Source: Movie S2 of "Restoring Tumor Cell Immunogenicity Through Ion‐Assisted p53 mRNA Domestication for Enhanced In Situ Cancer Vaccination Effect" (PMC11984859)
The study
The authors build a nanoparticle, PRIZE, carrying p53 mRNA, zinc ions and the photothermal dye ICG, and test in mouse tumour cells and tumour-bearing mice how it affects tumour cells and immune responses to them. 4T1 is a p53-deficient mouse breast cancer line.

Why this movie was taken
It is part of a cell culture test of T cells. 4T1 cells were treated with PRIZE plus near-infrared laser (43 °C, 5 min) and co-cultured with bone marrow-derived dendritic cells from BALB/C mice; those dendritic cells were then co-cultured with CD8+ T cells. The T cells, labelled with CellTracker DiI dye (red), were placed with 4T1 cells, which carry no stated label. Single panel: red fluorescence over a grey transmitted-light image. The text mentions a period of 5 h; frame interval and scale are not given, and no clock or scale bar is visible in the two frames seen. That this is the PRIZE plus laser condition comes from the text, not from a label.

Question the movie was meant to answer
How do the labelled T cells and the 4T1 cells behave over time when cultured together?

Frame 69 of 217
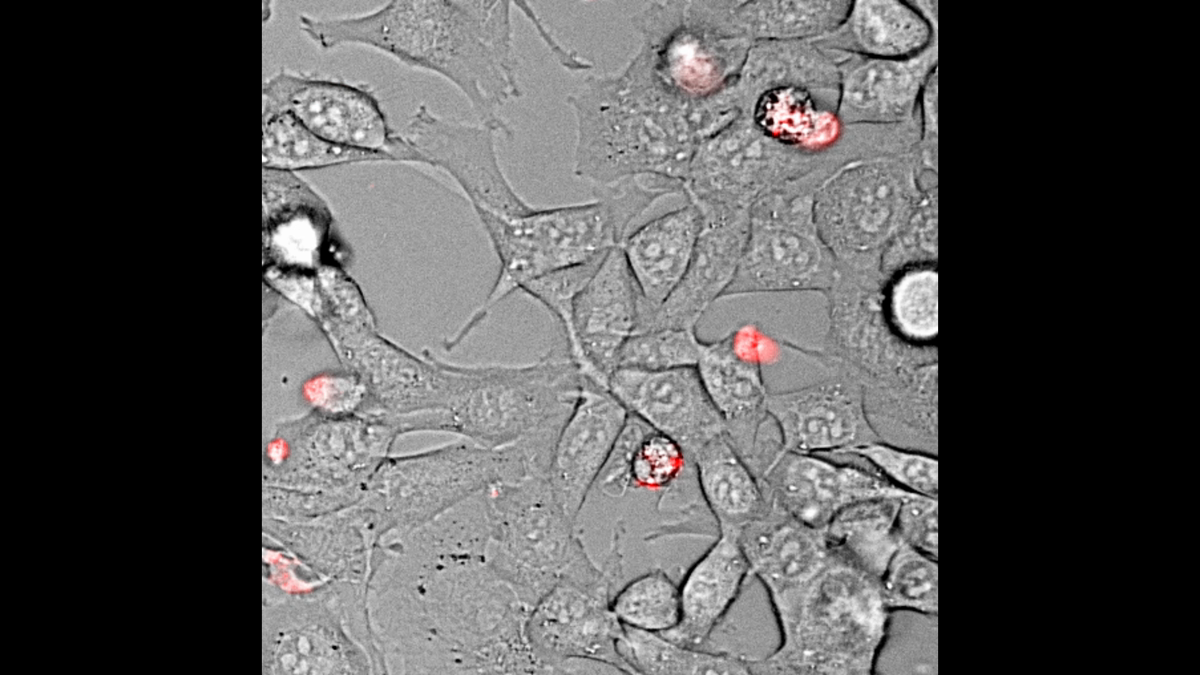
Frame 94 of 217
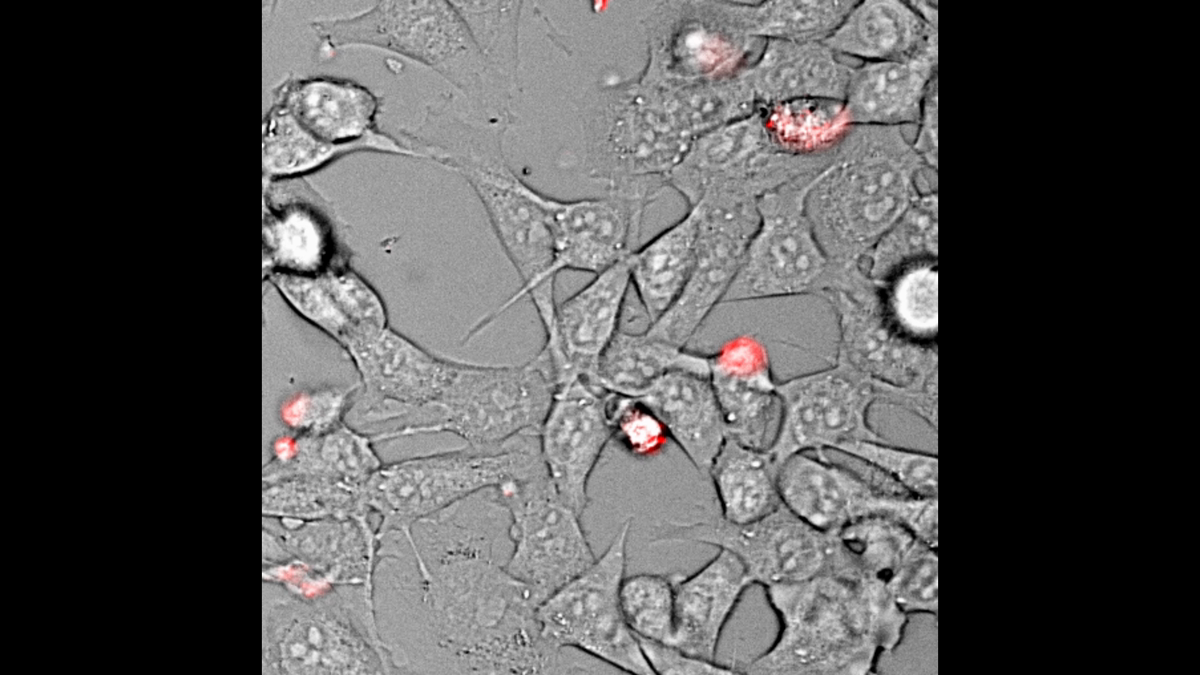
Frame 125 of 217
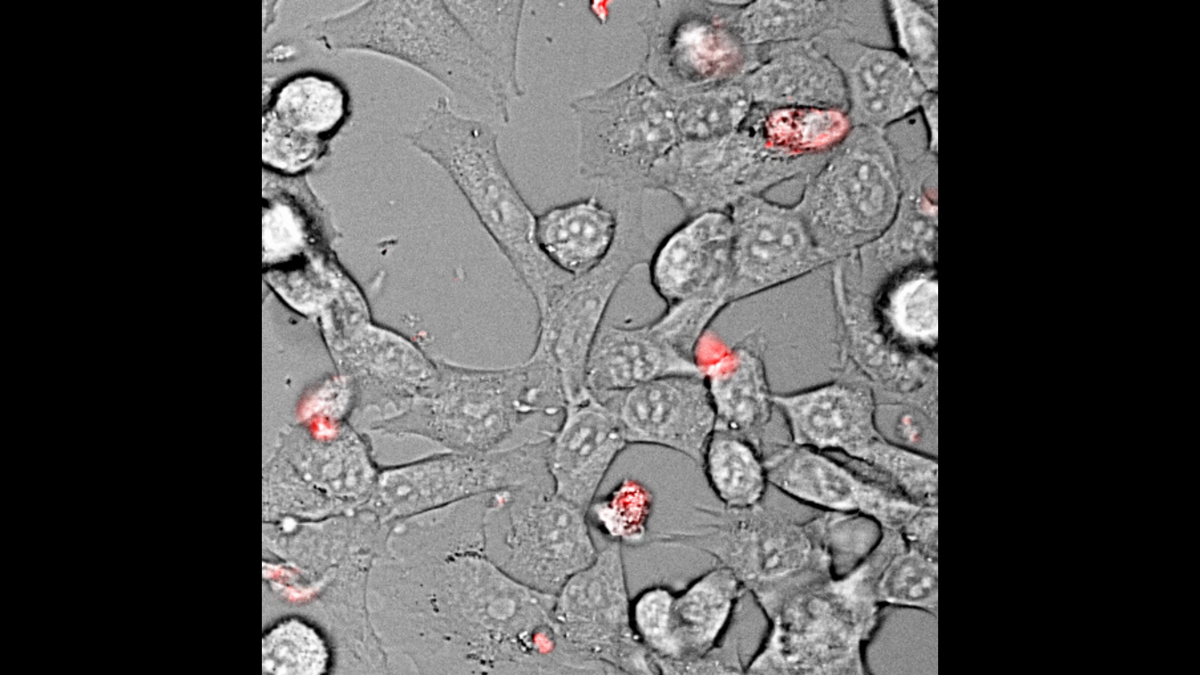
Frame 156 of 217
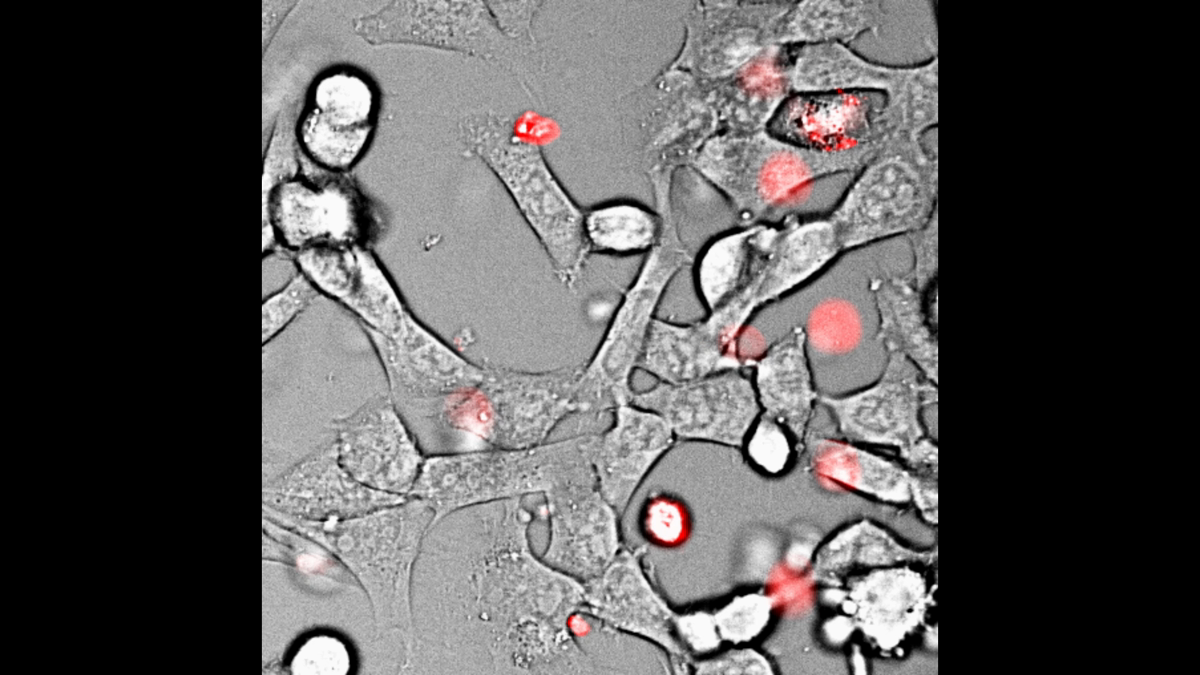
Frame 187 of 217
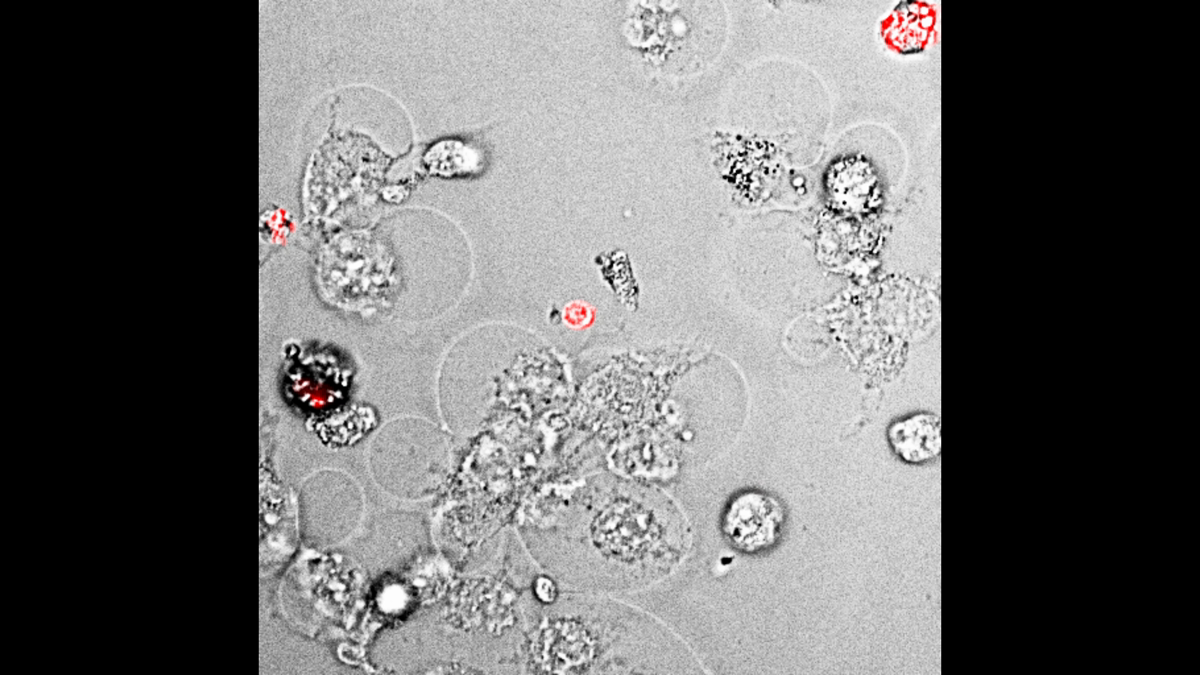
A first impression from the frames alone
4T1 remnants keep their footing while their membranes balloon, unlike the contracted, blebbed cell at frame 156. Seen: many remnants remain low, granular and grouped, some with thin processes still on the substrate. Their clear balloons are often wider than the cell body. At frame 156 the injured corner cell is instead thick, contracted and surrounded by small round blebs. Known: pyroptosis and other primary lytic death often leave a flattened, attached body with large balloons, whereas apoptosis usually contracts the cell before any secondary lysis. Inference: two death routes may operate, or one route is caught early and late. 4T1 is reported to be low in gasdermin E (PMC9840172), so ballooning this widespread would be unexpected if gasdermin E drove it. The break before frame 187 prevents linking the two forms of death, and late lysis in a failing culture remains possible.

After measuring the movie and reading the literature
Ballooned tumour-cell remnants in an unmatched final picture
In the last picture about 13 of 18 flat, grainy remnants, presumed tumour cells, have large clear membrane balloons, but the picture cannot be matched to earlier ones and has no death marker or control, so it cannot show two ways of dying, and the paper already calls this shape pyroptotic.

The decisive tests cannot be run: there is no membrane-entry dye, gasdermin readout, T-cell-free culture or continuous view of a dying cell. Two death routes therefore cannot be tested here.

What is seen is real. In the last still I marked 25 unlabelled bodies. Eighteen are low, granular and pale, and about 13 of these have a thin clear balloon beside or around them; 1 of 7 compact bodies also has one (by eye). Ten of 12 balloon rims could be scored, and all 10 exceeded 60 random circles in the same still. Two cruder tests had failed, and random circles in other stills reached values above two of the ten. At frame 156, one corner cell is bright, thick and ringed by small blebs, although dark edges strengthen across that whole still, so focus may contribute.

The comparison is what fails. The movie is seven stills. The last matches none of the six earlier ones (0.31-0.35), while true neighbours score 0.61-0.76 and rotated nulls 0.35-0.40. I first took this to favour a different field strongly. A control weakens that: deleting patches from a same-field still also broke the match, while shrinking cells did not. So massive detachment is possible. The changed crop and brightness, and a 5 h label against 4 h of monitoring in Methods, still suggest a break. Either way, no cell is followed from blebbing to ballooning, and "keeping their footing" is not shown.

Both readings have precedent. Tracked prostate cells show adherent, large-blebbed lysis apart from rounding, blebbing apoptosis (PMC6994697). But the same macrophages can bleb first and balloon later (PMC5216131). Low gasdermin E in 4T1 is no firm objection: the cited paper shows GSDME-dependent ballooning in 4T1 after virus (PMC9840172). Swelling is also common to several kinds of necrosis (PMC10657445).

Failing culture remains a rival. All four red objects in the last still are patchy, though their values overlap with those at 4 h, and T cells were one to five tumour cells.

The source paper already reports swelling and large bubbles, calls them pyroptotic from shape, and zooms on this field. It does not discuss the blebbed cell. I therefore keep only this: ballooned remnants are real in one still, already published, with cause and route unknown. The useful residue is a caution that the final still should not be read as the same cells one hour later.

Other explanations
1. ONE ROUTE, EARLY AND LATE (blebbing, then ballooning). FOR: the same macrophages bleb and then balloon when DFNA5/GSDME is present (PMC5216131); the blebbed still comes first; 1 compact body also has a balloon. AGAINST: 0 cells can be followed across the break. About 0.35.

2. CULTURE-WIDE LYSIS NOT SPECIFIC TO T-CELL KILLING (osmotic, evaporation, light, delay). FOR: 4 of 4 red objects in the last still are granular or patchy, CV 0.75-0.94; Methods use 2,000 T cells per 10,000 4T1. AGAINST: the 4 h red objects overlap in CV (0.36-0.90, 11 objects), CV depends on focus, and nothing measures the medium. About 0.3.

3. T-CELL-DRIVEN PYROPTOSIS (authors' view). FOR: morphology; GZMB and TNF-alpha rise. AGAINST: no gasdermin test or control found; 4T1 is GSDME-low and did not pyroptose with etoposide. This is no firm barrier, since virus-treated 4T1 ballooned through GSDME (PMC9840172). About 0.2.

4. TWO SEPARATE ROUTES (first reader's lead). FOR: two shapes. AGAINST: 1 blebbed cell in 1 still, against an unmatched still with altered contrast. About 0.1.

5. OPTICAL OR DISPLAY ARTEFACT. AGAINST: rings differ in size and offset, and 10 of 10 scorable rings pass the same-still null. About 0.02.

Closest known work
Nearest: PMC11984859 (source, passages and Figure 3 opened): same picture, already named pyroptotic from shape; only the contrast with 1 blebbed cell at 4 h is left, and it is not testable.
PMC6994697 (passages opened): label-free time-lapse separating rounding, blebbing apoptosis from adherent, large-blebbed lytic death. Same contrast, in tracked prostate-line cells with caspase and PI readouts.
PMC5216131 (passages opened): blebbing and ballooning as successive stages of one DFNA5/GSDME route in macrophages.
PMC9840172 (passages opened): 4T1 GSDME-low, yet GSDME-dependent ballooning after oncolytic virus; no T-cell killing in the passages read.
PMC10657445 (passages opened): swelling, including hypotonic shock, activates NINJ1 in several necrosis types.
PMC12779560 (abstract only): SIGLEC12 loss gives ballooning in necroptosis.
Left as new: nothing established.

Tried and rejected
Ring tests 1 and 2 did not separate seeds from random circles; replaced by the smooth-ground ridge test, which does within the still. ORB matching: 5-7 inliers even for two true neighbouring pairs, so uninformative. Texture correlation: rotation nulls up to 0.17, close to the true 0.18-0.20 pairs. Mask registration as proof of a different field: rejected, because a patch-deletion control from the same field also failed (0.25-0.32). SIFT unavailable. Five searches on T-cell killing, 4T1 and ballooning found no paper pairing these two forms in 4T1; not proof of absence. Ballooned bodies were assigned by eye only, with no second reader.

